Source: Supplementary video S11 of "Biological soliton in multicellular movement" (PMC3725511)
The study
The authors film starved cells of the slime mould Dictyostelium discoideum on agar after their bacterial food has run out. They use a non-chemotactic mutant, KI-5, which does not aggregate as wild-type cells do, and study the arc-shaped multicellular structures that travel across its cell layer.

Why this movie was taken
It is a manipulation experiment. Cells lying in front of one moving multicellular structure were removed from the agar, and the structure was then followed. The caption does not name the strain, but the paper describes only KI-5 for these experiments. It is a single low-magnification view, apparently through a stereomicroscope, with no fluorescent marker; the blue-green tint is not a label, and relief and shading show the cell layer. The time-lapse covers 2.5 h compressed to 15 s (450 frames, so about 20 s per frame on average; some frames are repeats). No clock or scale bar is visible in the first or last frame.

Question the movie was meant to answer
Does a moving structure depend on the cells in front of it, and what, if anything, happens to its shape and movement when they are removed?

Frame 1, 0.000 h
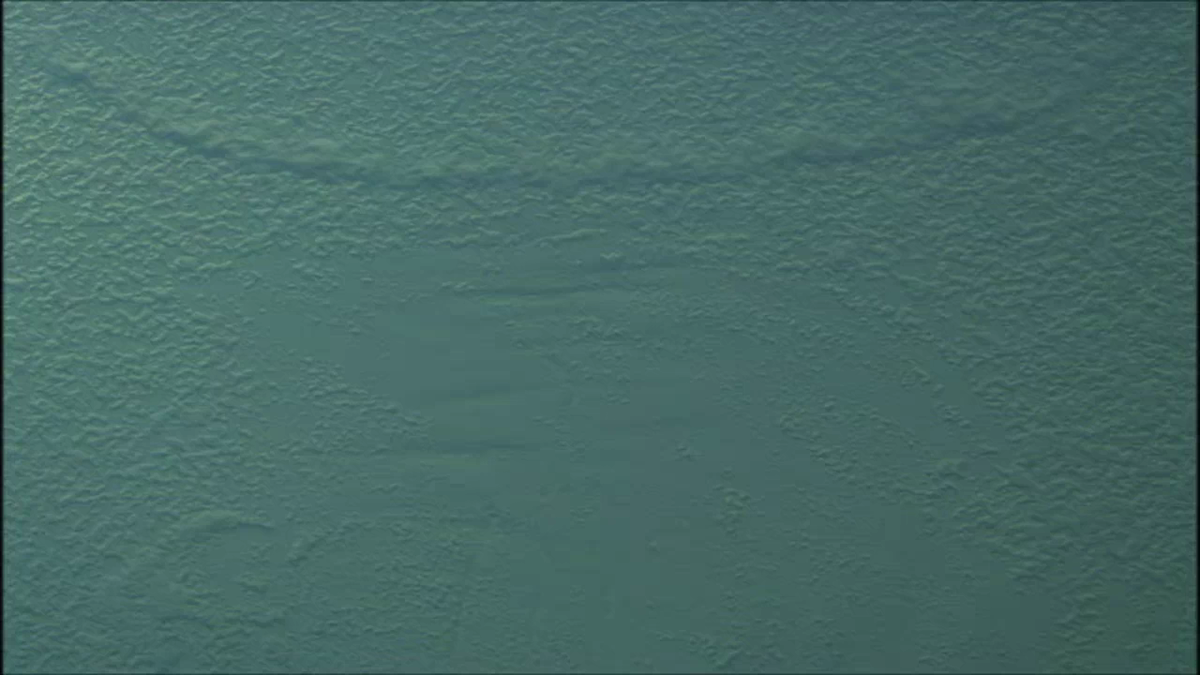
A starved sheet of Dictyostelium amoebae is carrying a multicellular band toward a patch of agar that has just been stripped of most of its cells. In wild-type Dictyostelium, starving cells relay pulses of cAMP and stream up the gradient into mounds. KI-5 cells do not aggregate this way. In later work on this strain, bands formed through contact: each cell follows the tail of the one it touches, and mutants lacking the adhesion protein TgrB1 made no bands (PMC7213982). One frame cannot show whether that holds here.

The band is a broad, continuous arc, seen as a shaded ridge because cells are crowded or piled there, and it bulges toward the cleared ground. The rough layer on both sides of it is made of many individual cells and small clumps. Cells persist behind the arc, so if it has already crossed that ground it did not sweep it clean; it may take up cells in front and shed others behind.

The removal is incomplete and lopsided: smooth, streaked agar is dotted with leftover clumps, and the thinned ground reaches under the path of the inner part of one flank, while the other flank faces mostly intact sheet. A strip of undisturbed cells still separates the arc from the gap. The band should therefore meet normal ground first. If it needs cells ahead, it should stall, thin or break wherever the ground is thinned and continue over dense cells; if it is self-sufficient, it should cross intact.

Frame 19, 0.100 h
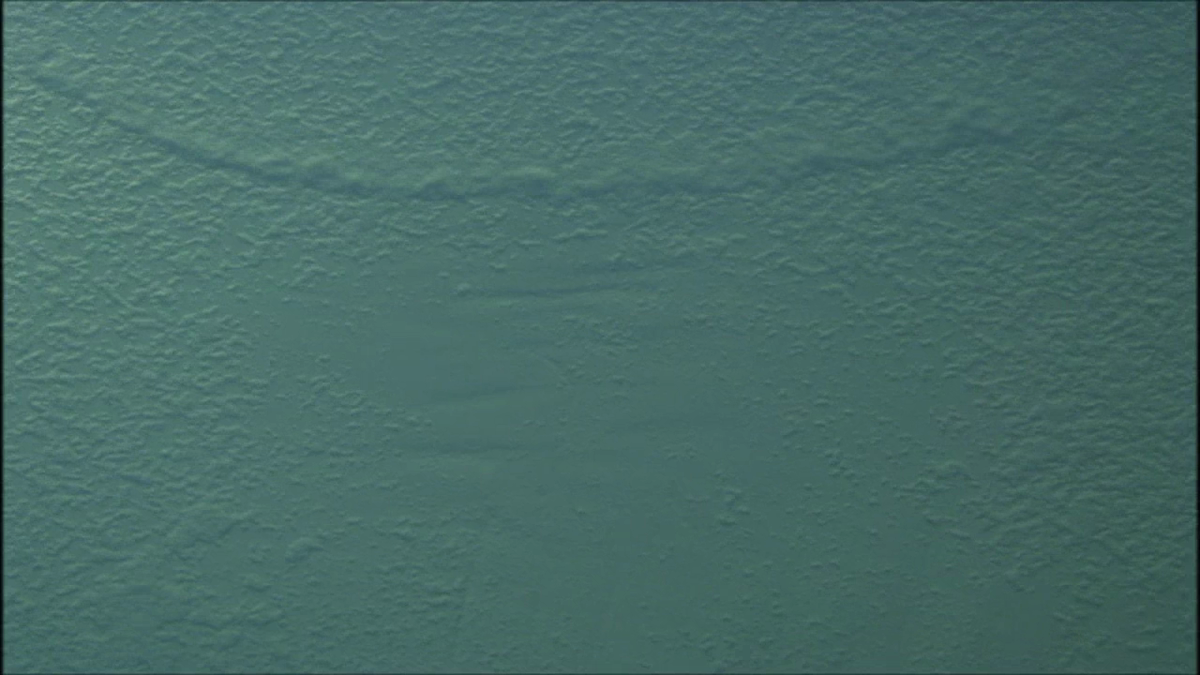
The band is creeping forward as a coherent unit through the strip of intact cells, still short of the stripped ground. Its leading edge has advanced slightly along most of the arc and stays continuous, but it has become sharper and lumpier. Neighbouring groups of cells probably press ahead or pile up unevenly while staying joined. The band has not yet reached the gap, so this unevenness cannot be put down to missing cells.

The amoebae around and inside the gap are moving independently of the band. Leftover clumps have loosened into scattered single cells or small groups, and the edges of the gap have become more ragged as cells spread onto bare agar. This probably reflects ordinary random crawling, and it shows that cells here remain motile after the scraping. The gap is therefore slowly being reseeded, so the band may meet sparse cells there rather than truly empty ground.

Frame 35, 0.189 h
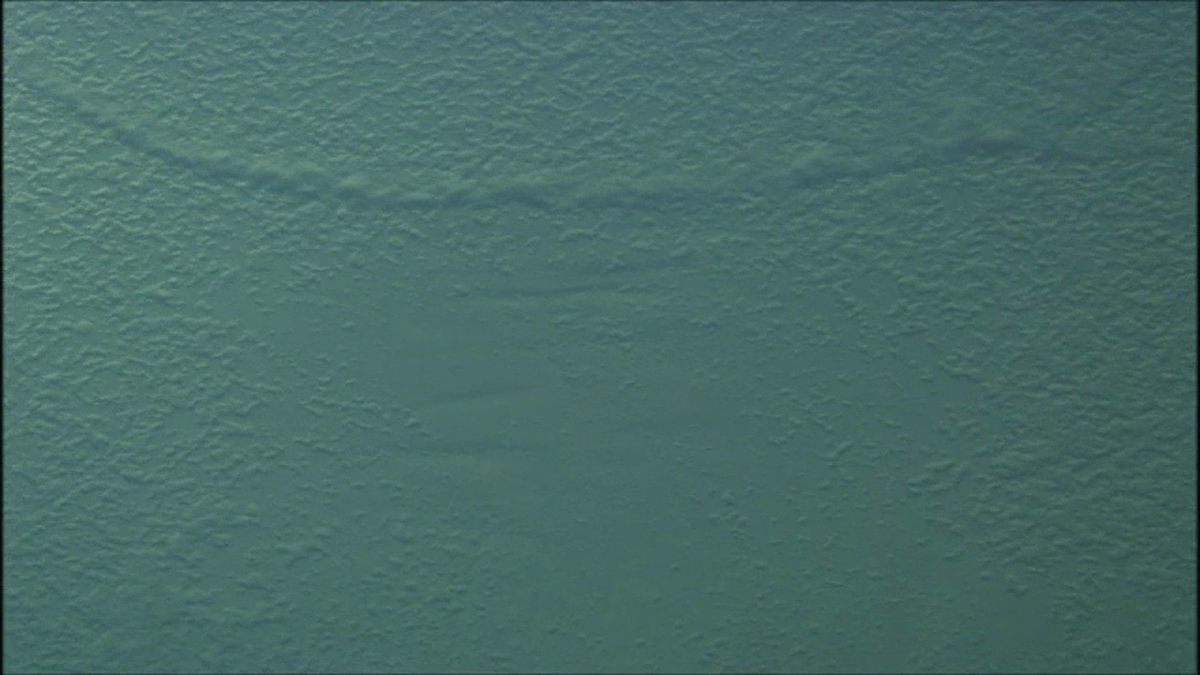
The band keeps moving as one connected sheet of cells, and its middle and both flanks advance by similar small amounts. Its edge remains continuous, and the bumps along it change shape without detaching, which fits cells shifting within a cohesive group. The amoebae just ahead keep their irregular texture up to the edge and show no obvious streaming toward it. That favours the band meeting cells where they lie over long-range attraction, though single-cell paths are not resolved here.

The intact strip is now narrower because the band is advancing into it, and its far side is also loosening as amoebae scatter into the stripped ground. The middle is thus approaching sparser cells, but it has not clearly slowed or thinned relative to the flanks, so the test is still ahead. Toward one end, a faint ridge now continues sideways from the arc; this could be more of the same band or a neighbouring one meeting it.

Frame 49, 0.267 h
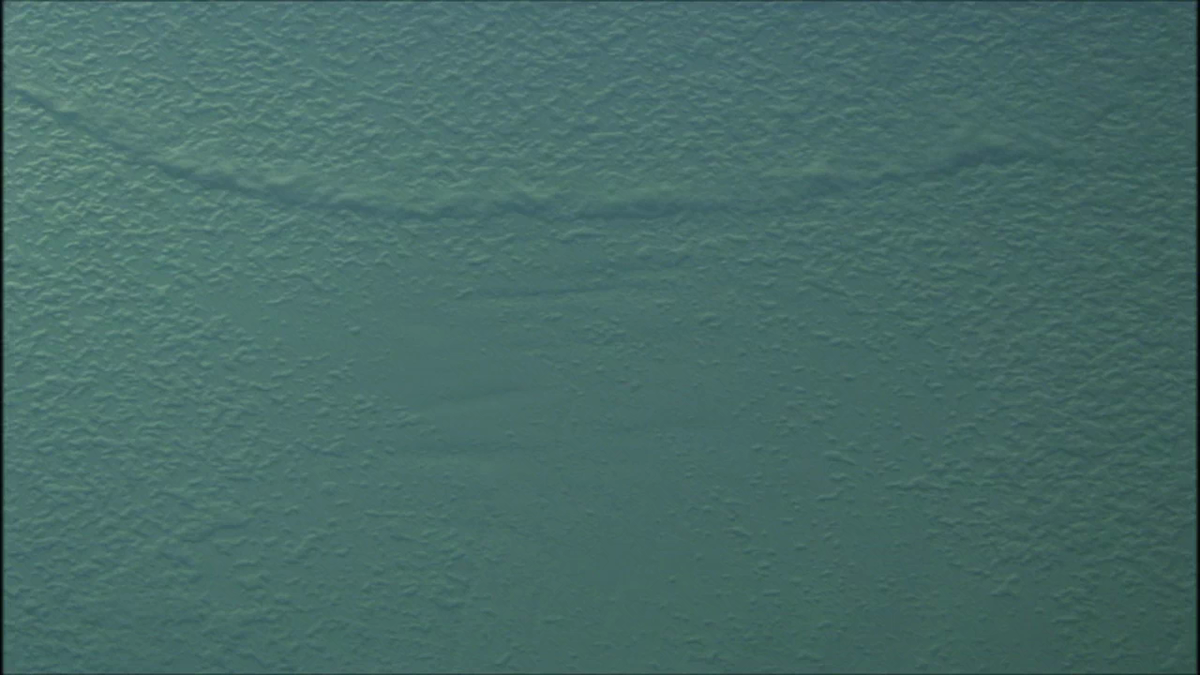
The band is now at the thinned margin of the intact strip and is still advancing as one connected group. Its middle and both flanks, including the one at the junction with the other ridge, have moved forward by nearly the same amount and at the same steady pace as before. Contact with that ridge is therefore not visibly holding the band back. In other KI bands, colliding bands appear to pass through each other and keep their shape (PMC7213982), so a brief encounter need not stop either one.

The front has also become a smoother, more continuous line, with the earlier bumps less pronounced. Cells may be holding together tightly enough to even out local protrusions, or the sparser cells ahead may add fewer irregularities. The middle shows no break or slowing, though the test has barely begun. Amoebae ahead remain scattered without visible streaming toward the front, and the layer behind keeps its rough texture, so many cells still occupy ground the band has crossed.

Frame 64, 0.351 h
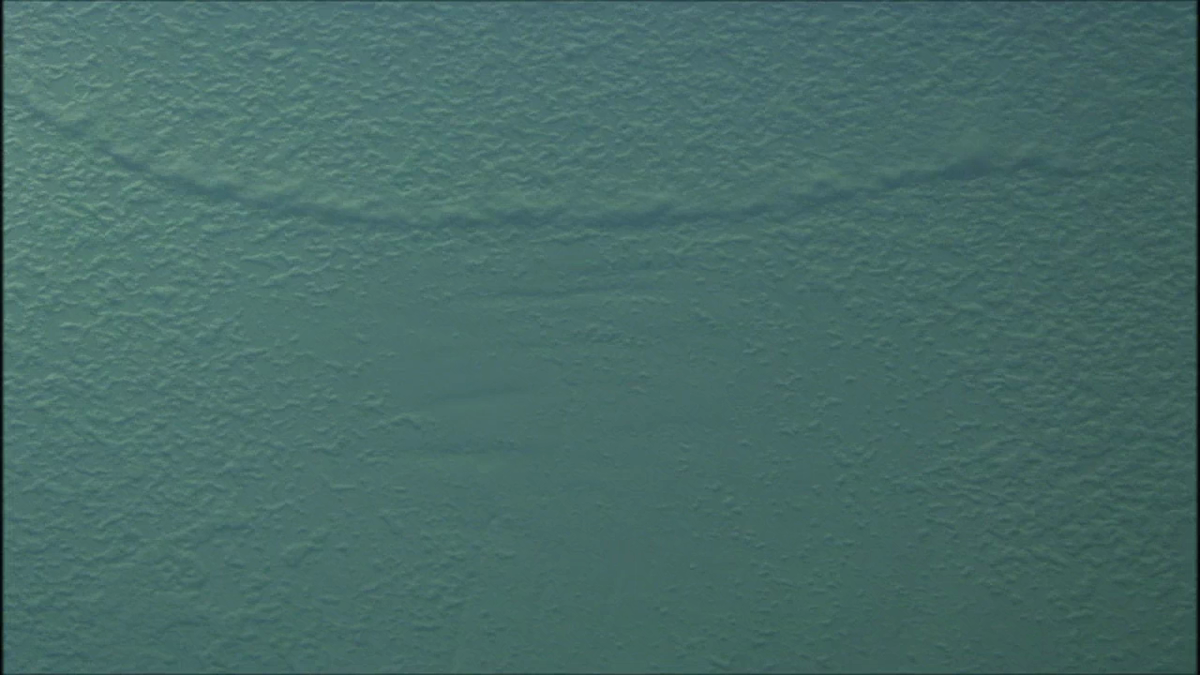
The band is still travelling as one cohesive group into the thinning margin. Both flanks keep the earlier pace, and the middle differs from them by too little to be called slower. The ridge continuing sideways from the junction is more distinct and lies in line with the arc, so cells on the two sides may be joining into one front while it keeps moving.

The middle remains unbroken although the ground ahead of it already carries fewer cells than the layer behind. Cells already in the band, or the sparse ones it still meets, are evidently enough for now. At the opposite outer end, the ridge has become fainter and more fragmented although dense cells lie ahead, so local weakening of the band can occur without cell removal. Sparse amoebae still separate the middle from the barest agar.

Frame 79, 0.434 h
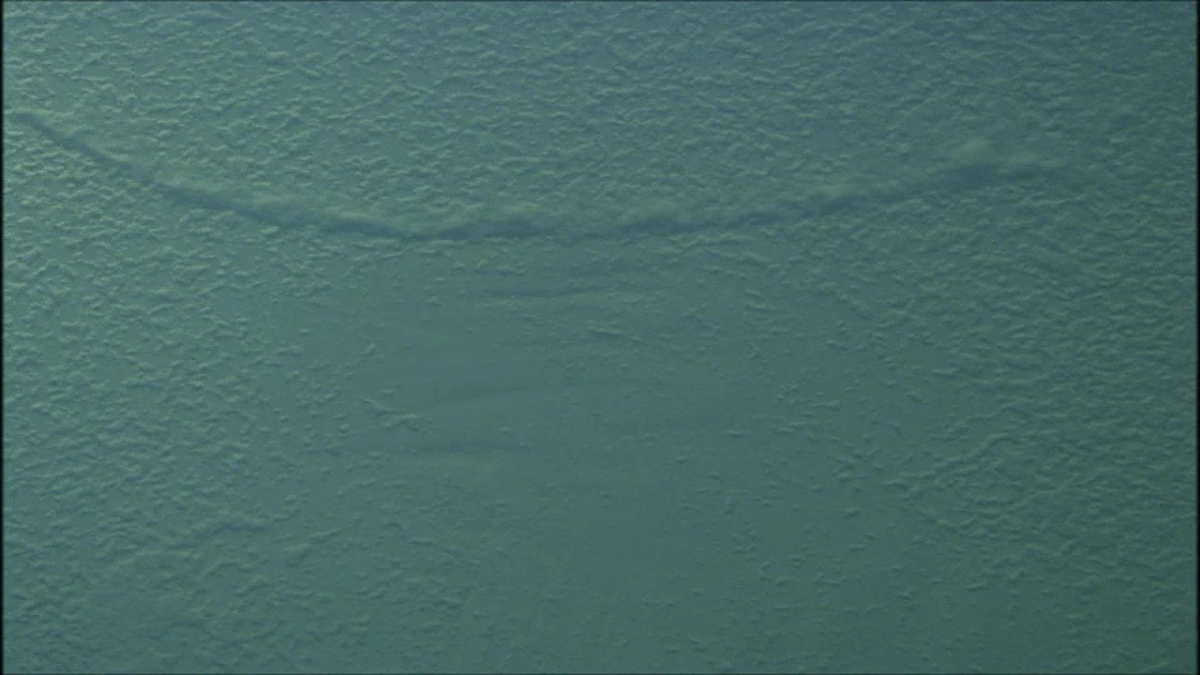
The band is still moving as one joined group of cells, and its middle keeps the same pace as its flanks although it now faces clearly sparser ground. Speed therefore does not yet respond to the loss of cells ahead. The middle ridge looks fainter and lumpier in places, as if fewer cells are piled there. This is what a band that needs cells ahead would show first, but the change is small.

The outer end that had looked fragmented has re-formed as a thin, continuous ridge, so that weakening was temporary and the cells there could regroup. At the junction, cells are heaped into a larger bulge just behind the front, perhaps where two groups are merging. Leftover amoebae in the gap keep scattering, with no visible streaming toward the band.

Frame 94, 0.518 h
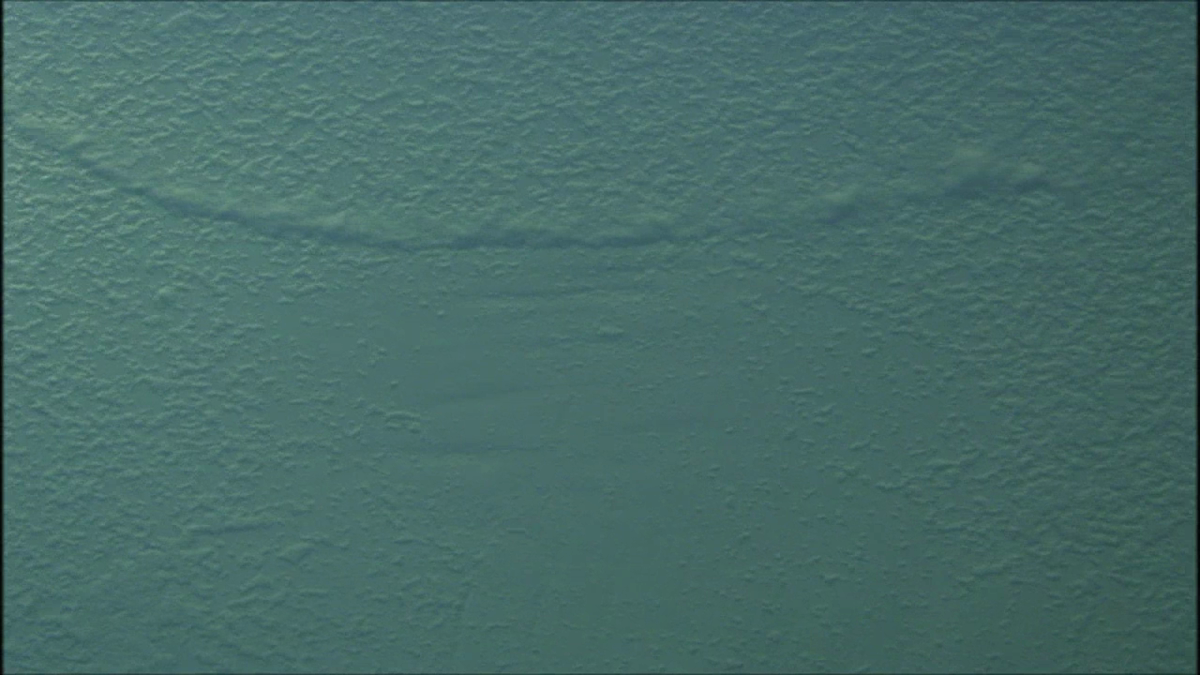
The band is still advancing as a group of cells, but its ridge has weakened on one side. Between the middle and the junction, the once continuous ridge has thinned to a faint, patchy stretch, leaving a separate clump beside the heaped cells at the junction. Cells there have probably drawn into the neighbouring masses or dropped back into the layer. The ground ahead of this stretch is still fairly well populated, whereas the middle faces much barer agar and remains joined. Too few cells ahead is therefore a poor explanation, and a local fluctuation is more likely; the outer end re-formed after a similar weakening.

The middle has closed up into a crisp, continuous ridge and moved forward as far as both flanks. Its fading was therefore temporary too, which weakens the case that sparse ground was already thinning it. Some cells still lie ahead, so the band has yet to face truly empty agar.

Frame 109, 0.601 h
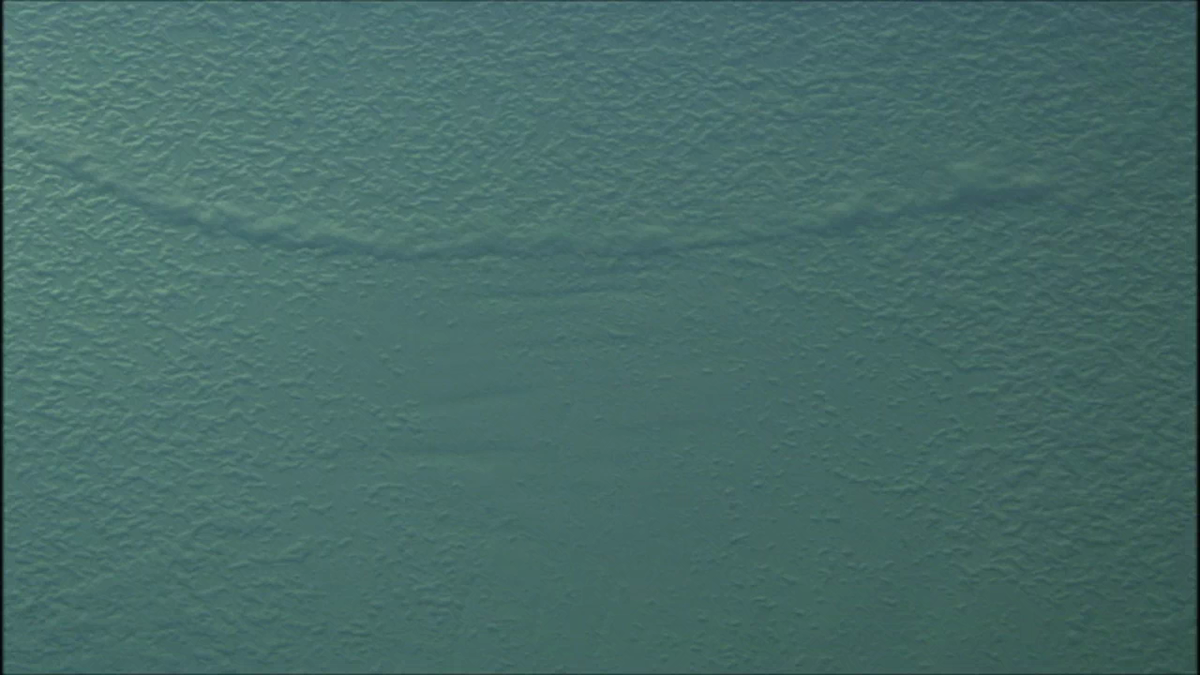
The band has repaired its weak stretch and is again one connected group of cells from the outer flank to the heaped junction. Cells between the middle and the junction first gathered into a thin line, then a continuous ridge that took in the formerly separate clump. The thinning was thus a temporary fluctuation, not a lasting loss caused by sparse ground. Cells probably rejoined through contact with neighbours on either side, or moved up from the layer behind; single-cell paths are not resolved.

The flanks, the middle and the heaped junction all keep the same pace, so neither the repair nor the sparser ground has changed the band's speed. The middle's crisp front has become lumpier and softer, perhaps because fewer cells are piling up there, but similar changes have reversed before. Its cells are now almost at the barest agar, where scattered amoebae still show no streaming toward them. So far the band tolerates thinned ground without breaking; truly empty ground remains untested.

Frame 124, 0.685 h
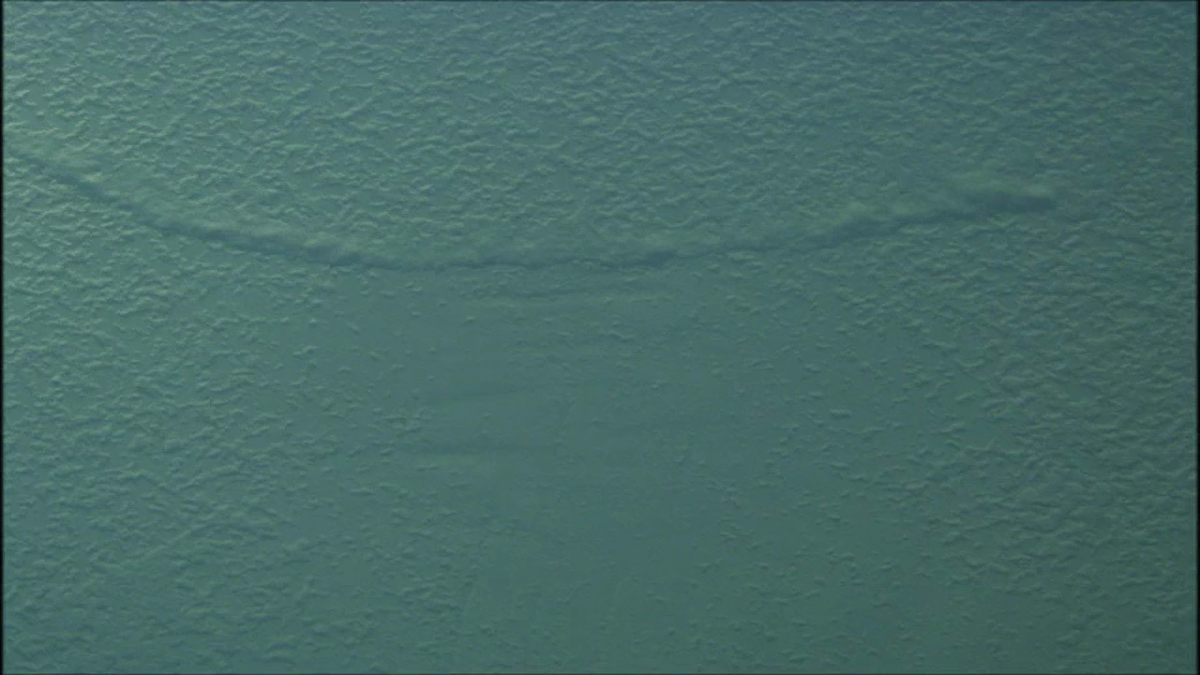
The band is still advancing as one connected group of cells, and its middle has now reached the edge of the barest agar without stopping or slowing. The ridge there stays continuous but is lower and thinner than along the flank away from the junction. This is what I would expect if cells keep leaving the band behind while fewer are taken up ahead. In other KI bands, the band outruns its own cells, building at the front and coming apart at the back (PMC7213982), so a shortage in front should first cost it mass. Earlier fading here reversed, however, so a lasting decline is not yet shown.

The heaped cells at the junction travel at the same pace while drawing into a denser, tapered mass. The stretch between them and the middle stays joined and keeps up, so the repair is holding. Leftover amoebae in the gap remain scattered, with no visible streaming toward the band.

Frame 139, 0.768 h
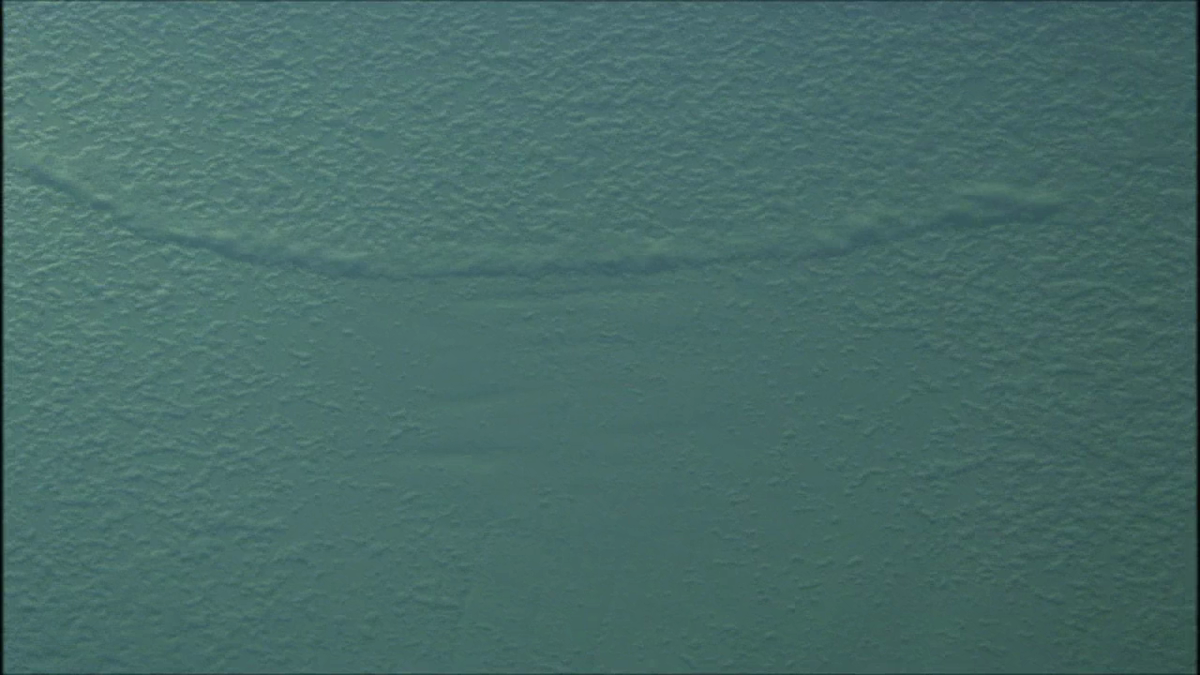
The band is carrying its middle onto the fringe of the barest agar without losing cohesion. The middle keeps the same pace as the flanks, and the ridge there is still continuous, though low and lumpy. Sparse ground is thus lowering the ridge without yet visibly slowing it. Cells already in the ridge may be enough to carry it for a while, with contact between neighbours, or the pull of the better-supplied flanks, holding the front together; these frames cannot separate the two.

The repaired stretch between the middle and the junction remains joined and keeps up. The heaped cells at the junction also keep pace, but their relief is softer, perhaps because the pile is spreading. Rough layer still lies directly behind the ridge, consistent with cells being left behind, while the few amoebae ahead remain scattered.

